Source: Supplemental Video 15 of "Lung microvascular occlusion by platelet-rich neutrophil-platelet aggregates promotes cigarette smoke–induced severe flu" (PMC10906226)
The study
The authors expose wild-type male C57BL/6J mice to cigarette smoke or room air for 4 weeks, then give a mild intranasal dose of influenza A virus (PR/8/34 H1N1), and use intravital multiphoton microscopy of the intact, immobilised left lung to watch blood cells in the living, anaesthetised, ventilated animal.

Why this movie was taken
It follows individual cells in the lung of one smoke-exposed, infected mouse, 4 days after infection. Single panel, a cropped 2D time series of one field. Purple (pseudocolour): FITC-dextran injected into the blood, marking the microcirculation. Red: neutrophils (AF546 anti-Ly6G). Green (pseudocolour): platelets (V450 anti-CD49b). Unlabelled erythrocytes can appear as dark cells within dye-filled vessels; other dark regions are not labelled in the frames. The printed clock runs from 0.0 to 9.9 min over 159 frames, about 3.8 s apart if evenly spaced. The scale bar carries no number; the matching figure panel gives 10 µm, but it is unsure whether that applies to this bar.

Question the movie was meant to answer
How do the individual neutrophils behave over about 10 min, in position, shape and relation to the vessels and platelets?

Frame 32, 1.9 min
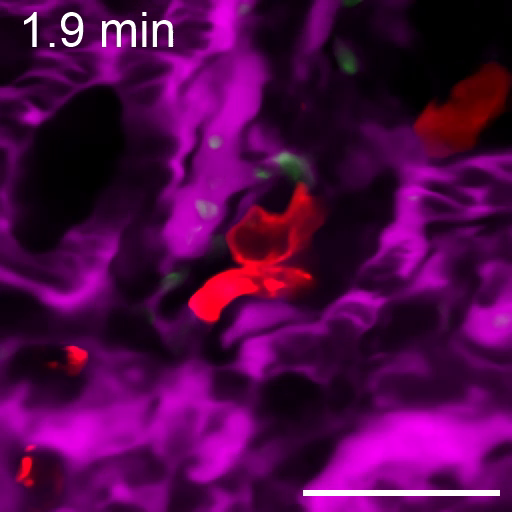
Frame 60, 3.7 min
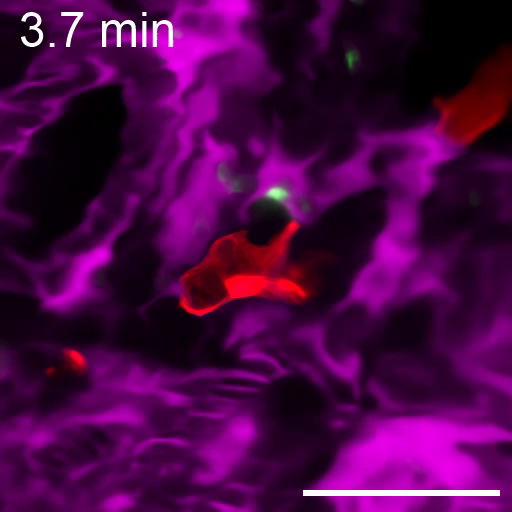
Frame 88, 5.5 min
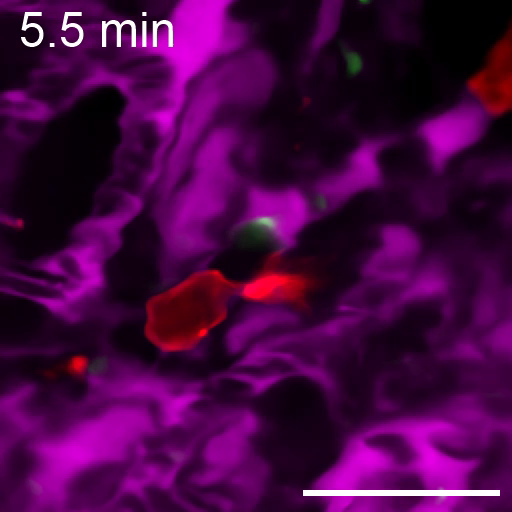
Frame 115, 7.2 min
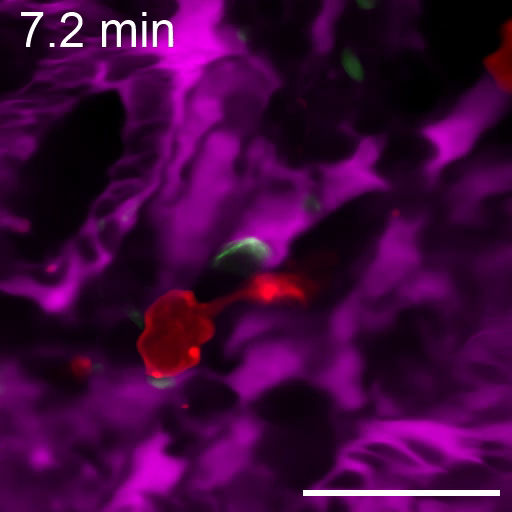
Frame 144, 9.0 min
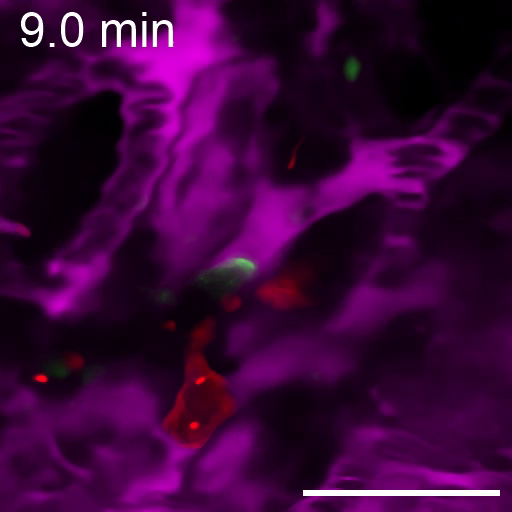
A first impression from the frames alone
A large speckled CD49b-positive mass lodges briefly, shortens and clears. Seen: at about 5.6-5.7 min an elongated CD49b-positive mesh, about two neutrophil lengths long, fills a vessel segment. It is shorter at 5.9 min and absent by 6.2 min, with plasma in its place. Single platelets elsewhere are small specks. The mass is granular and net-like and partly mixed with dye, not a smooth rim. Known: platelet aggregates circulate in inflammation, and megakaryocytes or their fragments can reach lung vessels. Inference: it may be a transient embolus that deforms through or breaks up, or a megakaryocyte fragment. A brief shift of plane into a resident clot is less likely because it does not recur at later respiratory phases.

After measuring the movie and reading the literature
A large platelet-marked clump passes through lung vessels
Once, in one living mouse lung, a large ragged clump carrying a platelet marker appeared in the blood vessels, stayed at a branch for about 22 seconds while its visible area shrank, and was gone within half a minute.

This is one event, in one movie of one mouse. Its identity is untested: there is no CD41, fibrin or DNA label and no z-stack.

The first reader's observation holds, and every-frame viewing adds to it. In frame 90 a green mass lies in a lower-left vessel, stretched to 237 x 49 px. One frame later, under four seconds, a mass of the same texture sits in the branch beside the neutrophils. It stays through frame 97, about 22 s, while its visible area falls, unevenly, from 5375 to 1068 px. Faint smears then appear to the upper right. A clot fixed above or below the plane is ruled out: nothing comparable returned over about 25 breaths.

What is it? It is a mesh of bright strands with dye values of 66-117 in its dim parts, against 12 in a nearby neutrophil. It is probably porous or thin, though plasma above or below could add to this. It has no detectable Ly6G, unlike the neutrophil-platelet clusters the paper is about. A loose platelet aggregate carried by flow is the best reading, at about 0.55. A megakaryocyte fragment is possible at about 0.27: a beaded thread trails from it in frame 92. Against that, no nucleus is seen and reported platelet release in lung vessels takes 20-60 min. Injected antibody debris or a clot from the injection site cannot be excluded.

Several measurements limit the story. The shrinkage mixes real loss with focus: frames 93-94 are blurred, and area rises again at 95. The right edge has its three strongest green signals in frames 101-103, but over the wider field frame 102 only slightly exceeds the maximum elsewhere, 68.4k against 54.5k, and the path of the pieces was not traced. So break-up is inferred. The branch fills with cell-free plasma around the mass, but similar columns occur without it, and a dark unlabelled object occupies the same branch at about frames 41-53. So blockage is plausible, not shown.

The paper describes this video only for its two neutrophils, and Fig. 5E skips these minutes. It argues that aggregates form in situ. Large platelet aggregates in influenza lung are already published (PMC8632260). What remains new is one followed sequence of arrival, holding and clearance. None of five other movies showed it (0 of 5), and they are poor controls. Nothing links it to smoke or infection.

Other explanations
1. Megakaryocyte cytoplasm fragment or proplatelet mass, 0.27. For: coherent reticular mesh, beaded trailing thread in frame 92, proplatelets are known to enter lung vessels; dye and antibody could enter open internal membranes (established knowledge). Against: no dark nuclear space seen in one optical plane, and it clears within half a minute, whereas reported release takes 20-60 min.
2. Injected or procedural debris (antibody precipitate, or a clot shed from the femoral injection site), 0.13. For: antibody was injected just before imaging; event is unique. Against: the strands stretch and thin like soft material. A catheter-shed platelet clot cannot be told from the best reading.
3. Fixed clot brought into plane by breathing, below 0.02: two positions, and no return over about 25 breaths.
4. Splicing or display artefact, below 0.02: no duplicated frames, background cells continuous, only the green object changes.
5. Intact leukocyte such as an NK cell, below 0.03: far longer, mesh-like, dye inside.
6. Two different bodies in frames 90 and 91: less likely, but not excluded at this frame rate.

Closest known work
PMC8632260 (opened at passages), the nearest: intravital lung imaging of influenza mice with CD49b label shows large platelet aggregates, counted up to the >=100 µm² class. Same: virus type, marker, organ, large aggregates. Differs: in the passages read, no single mass is followed through arrival, holding and clearance. That sequence, once, is all that is left as new.
PMC9745136 (review, opened at passages): megakaryocytes and proplatelets in lung vessels release platelets over 20-60 min; trapped megakaryocytes were reported after influenza. Same: large platelet-lineage bodies in lung vessels. Differs: much slower, and said to be clearly distinguishable from aggregates.
PMC10906226 (source, opened): neutrophil-platelet aggregates that form in situ and occlude vessels. Differs: this mass has no Ly6G signal and appears by movement.
PMC5256140, recalled as describing lung neutrophil-platelet microemboli in sickle cell disease: could not be opened, only a lead.

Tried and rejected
Breathing-plane shift: no return of the signal over 159 frames. Frame duplication: none around the event. Plasma column as proof of plugging: rejected, because frames 40 and 116-117 show it without the mass; an unlabelled dark object occupies the same branch at about frames 41-53, so brief holding there is not special to the green mass. Fragment shower as proof of break-up: weakened, because whole-field green in frame 102 is only about 1.25 times the maximum elsewhere and no path was traced. Strand width (about 4-5 px) is near the resolution of smoothed, compressed video and cannot tell platelets from fibrin. Size in µm not fixed. The screen used on the other movies recovers this event as the main movie's top hit, but its size threshold was not corrected for magnification.

